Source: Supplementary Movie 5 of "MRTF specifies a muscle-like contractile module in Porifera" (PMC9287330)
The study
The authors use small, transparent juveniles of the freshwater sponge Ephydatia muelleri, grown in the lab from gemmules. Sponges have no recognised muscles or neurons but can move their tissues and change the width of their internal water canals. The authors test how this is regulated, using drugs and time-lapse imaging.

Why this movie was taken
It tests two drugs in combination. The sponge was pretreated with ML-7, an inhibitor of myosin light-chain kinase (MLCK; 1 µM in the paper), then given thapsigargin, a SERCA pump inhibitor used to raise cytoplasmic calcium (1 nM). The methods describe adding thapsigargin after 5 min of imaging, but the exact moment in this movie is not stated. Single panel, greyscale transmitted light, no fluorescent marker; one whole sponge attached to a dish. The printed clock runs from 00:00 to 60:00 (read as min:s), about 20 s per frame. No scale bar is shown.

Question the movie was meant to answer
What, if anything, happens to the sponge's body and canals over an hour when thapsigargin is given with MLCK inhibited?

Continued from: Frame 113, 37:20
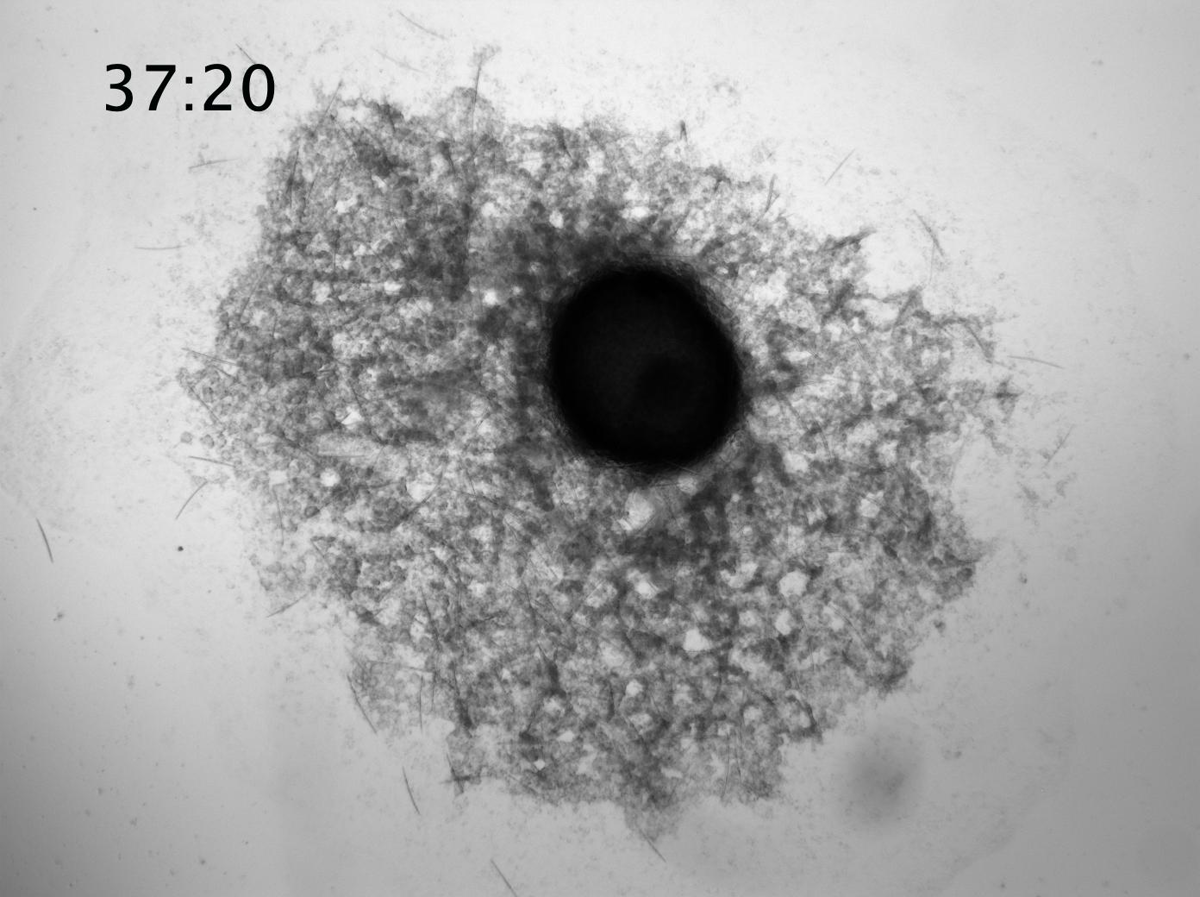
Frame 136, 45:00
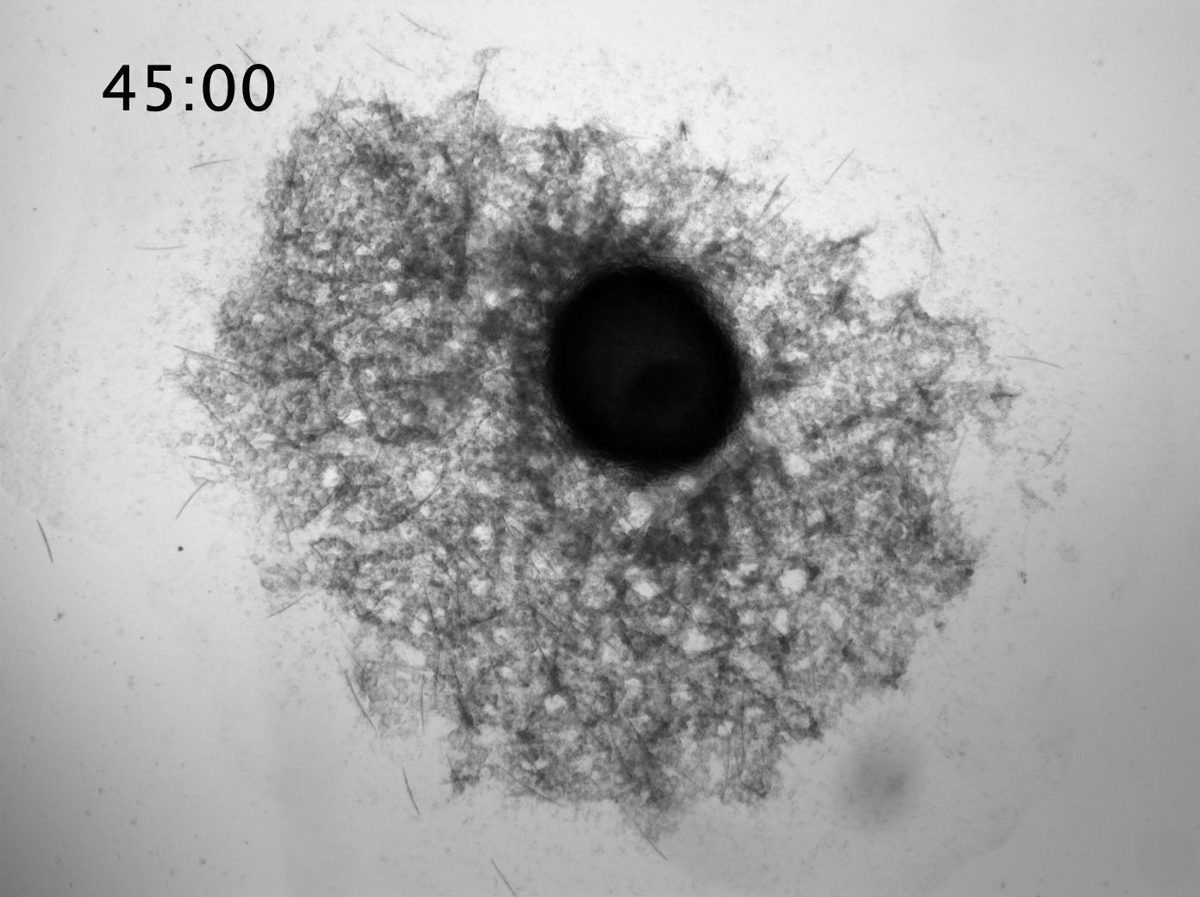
The sponge is still making slow local adjustments, with no shift into whole-body contraction. Above the husk, a clear space widens and rounds from about 39:00, partly reversing the earlier filling-in there. The upper-left tissue stays filled in, with small lumens blurred, and the lumen at the collar's left edge, which opened earlier, dims slightly toward the end. The collar itself changes little. Toward the lower left, two rounded lumens stay open, while another nearer the husk and one close to the lower-left edge become clearer. Most larger spaces below the husk also persist, though one to the right narrows.

A tent that was only sinking should not clear spaces again, so this mixed pattern better fits water and tissue shifting between neighbouring regions, perhaps under weak residual tension, rather than a synchronised pull. Nearly 40 minutes after the nominal thapsigargin addition, that remains compatible with MLCK inhibition blocking calcium's effect, but weak store depletion in this animal is not excluded.

The dense margin creeps in a little more, and the free edge of the thin outer film on the right side keeps withdrawing while cells crawl through it. The film's retreat, without canal collapse, could reflect tension or weakening attachment in the outer pinacoderm.

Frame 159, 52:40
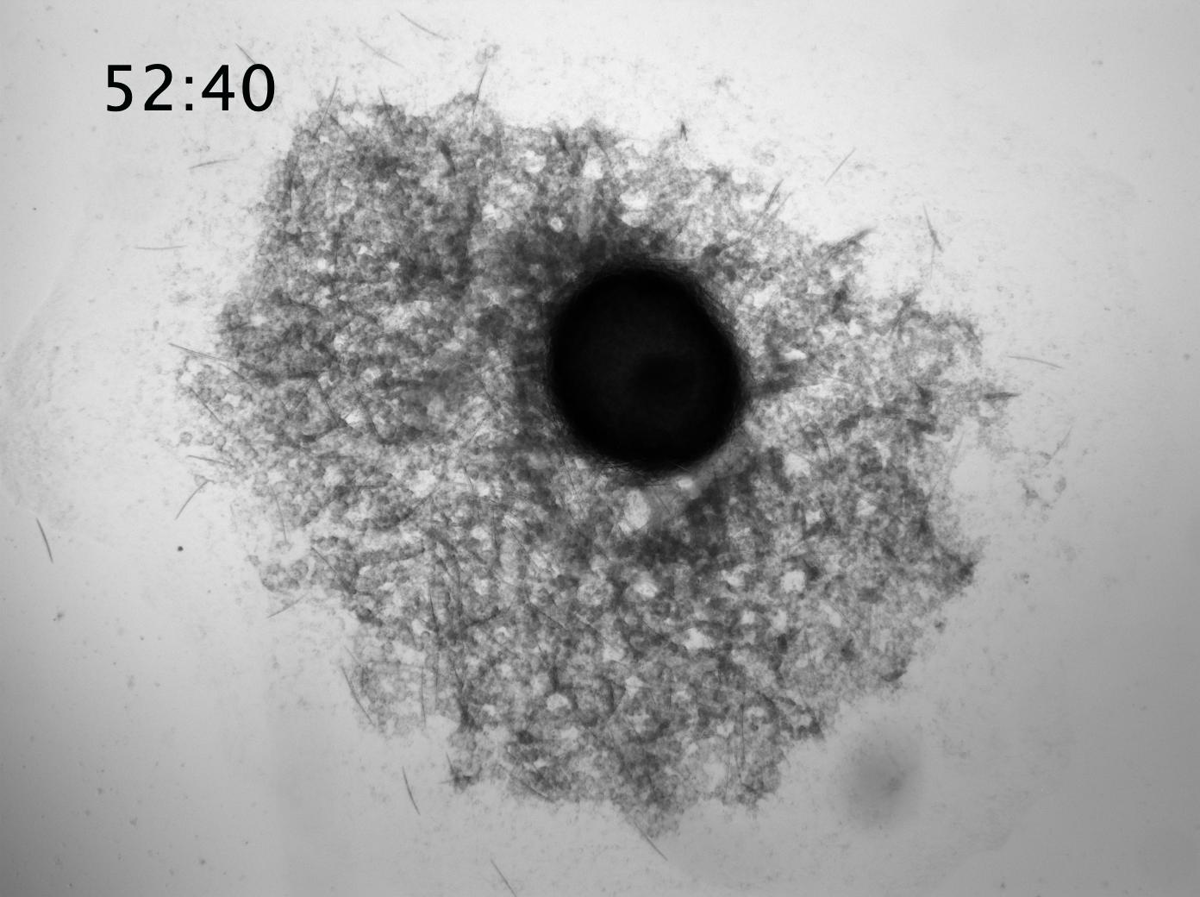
The sponge mostly holds its canal pattern, with small opposite adjustments and no contraction. The broad space above the husk stays open but grows no wider, a neighbour beside it becomes brighter and more sharply bounded, and a small lumen at the outer edge of the dense collar persists. A pale streak beside that lumen and the one at the collar's left edge dim. Toward the lower left, the rounded lumens lose some clarity from about 48:00 but none closes. The space against the husk's lower edge and several rounded lumens farther below stay open.

Such slow exchange between neighbours fits water moving between connected canals, or walls locally tightening and relaxing, though these remain guesses and a small change in depth could alter a lumen's clarity. The chamber-bearing margin is almost anchored, but one narrow tip on the right draws in by a few percent of a husk diameter, and the film edge outside it continues to recede. Nearly 48 minutes after the nominal thapsigargin addition, there is still no synchronised contraction, consistent with MLCK inhibition limiting the calcium response, yet leaving local canal adjustment and slow edge retraction possible.

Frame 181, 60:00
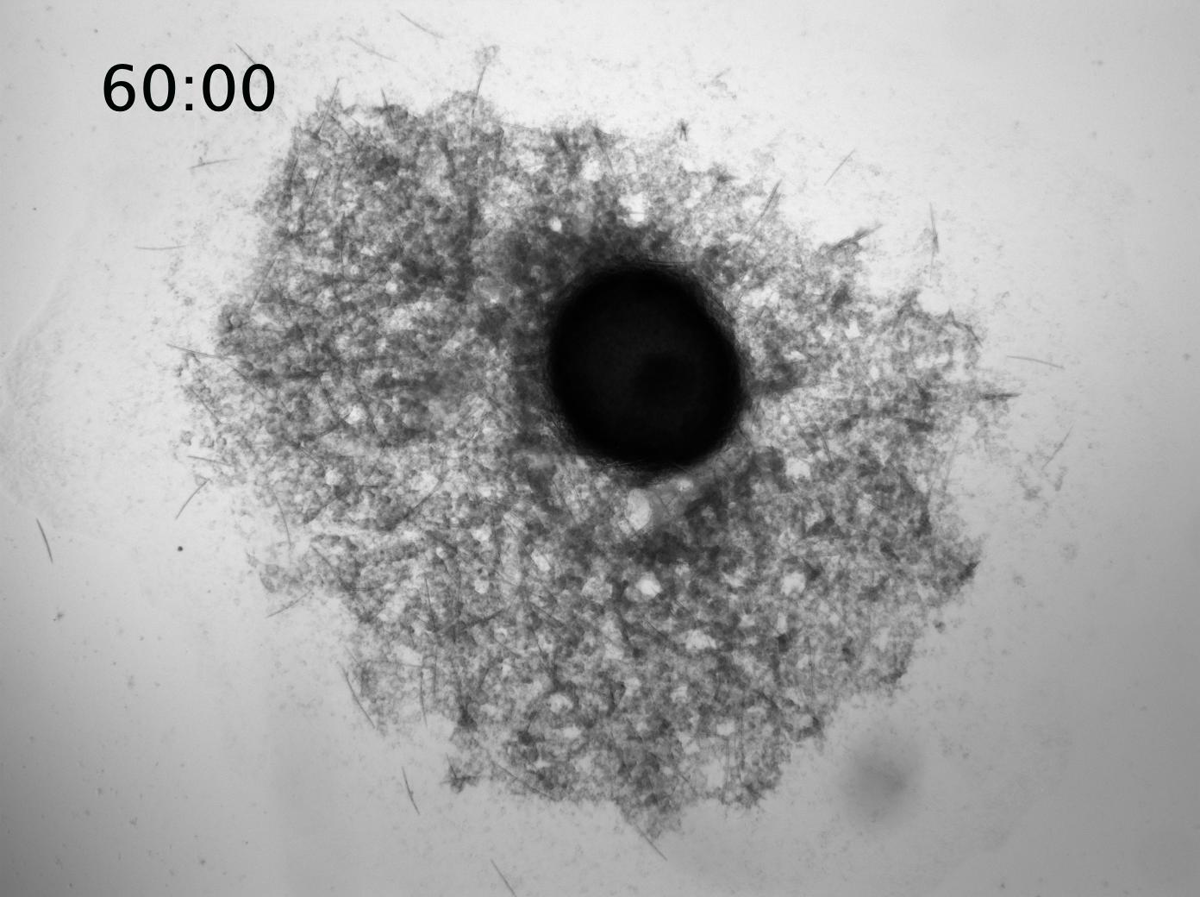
The sponge ends the hour with its canals nearly steady and no body-wide contraction. Above the husk, one lumen becomes brighter but narrower, and the small lumen at the outer edge of the dense collar sharpens and stays open. Below and to the left of the husk, rounded lumens remain recognisable to 60:00, one slightly smaller. The channel against the husk's lower edge stays clear, and several lumens farther below persist. The dense margin barely moves, while the outer film's free edge on the right creeps in further.

These small local changes again suggest water shifting between connected canals or residual wall tension, although tissue moving through the focal plane could alter how a lumen looks.

About 55 minutes after the nominal thapsigargin addition, the system remains mobile but uncoordinated. That fits a requirement for MLCK between calcium and tent contraction, with other processes sustaining slow reshaping. In the companion movie without ML-7, thapsigargin produced a strong contraction and recovery well within the hour, so the absence of one here is informative. This movie alone still does not show that calcium rose in this animal, nor what ML-7 does by itself; that needs calcium imaging, an ML-7-only control and replicates.

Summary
The juvenile sponge is a thin sheet of chamber-bearing tissue and canals around its gemmule husk, bordered by a thinner cellular film. From other work, actomyosin bundles in pinacocytes reshape such canals, with calcium acting on myosin through MLCK. ML-7 should block that step, while thapsigargin should raise calcium.

The largest change came early. From 00:00 to 07:40, broad pale gaps on the left filled in while small rounded lumens opened, most clearly below and to the right of the husk. The rate of change was highest in the first minutes, faded over about 15 min and then stayed low, with no later burst. By 29:40, tissue had thickened into a collar above and to the left of the husk. Neighbouring lumens then opened and closed in opposite directions, including a space above the husk that widened between 37:20 and 45:00. The dense footprint shrank by only about 3% in the hour, but the free edge of the outer film on the right withdrew by about a quarter of a husk diameter. Water moving between canals and weak residual tension are likely explanations, but neither was measured.

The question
This movie answers much of it. With MLCK inhibited, thapsigargin was followed by no abrupt or sustained whole-body contraction: at 29:40, 45:00 and 60:00 the sponge remains broadly spread, with many open lumens. It was not still, however, because its canals kept reshaping locally and its edges crept inward.

The paper's companion movies make the absence meaningful. A sponge given thapsigargin without ML-7 starts contracting between 03:40 and 04:00, is still contracted at 22:00 and has largely reopened by 29:40; its fastest change is roughly six times or more that seen here. A sponge given L-NAME and then thapsigargin also contracts.

The change between 00:00 and 07:40 stays ambiguous. It resembles a partial inflating phase and may reflect drift, handling or a weak response. It began before the nominal 5-min addition, but the companion's early onset shows that the printed clock may not match that time.

The result supports a need for MLCK between calcium and coordinated contraction. Establishing it still requires a marked addition time, evidence that calcium rose, an ML-7-only sponge and replicates.

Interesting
A tubular channel emerges beside the husk. A pale spot at 00:00 is lobed by 07:40 and extends along the husk by 45:00, remaining clear at 60:00. It could be a main excurrent canal, or possibly a flattened osculum. I am confident that it changes, but not of its identity. Tracking beads or dye in the flow would test this.

The outer film is present from 00:00, and its edge retracts. From about 15:00 the edge on the right moves steadily inward, faster than the dense margin, which develops notches there by 29:40 and 45:00. I am confident of the retraction; tension in the outer pinacoderm or loss of attachment could cause it. Membrane labelling with side-view confocal imaging and myosin or ROCK inhibitors would help.

Single cells crawl through the film all hour, so cell motility continues with ML-7 present. They are probably mobile mesohyl cells, but their identity is a guess; labelled cell tracking with and without ML-7 would test whether the drug slows them.

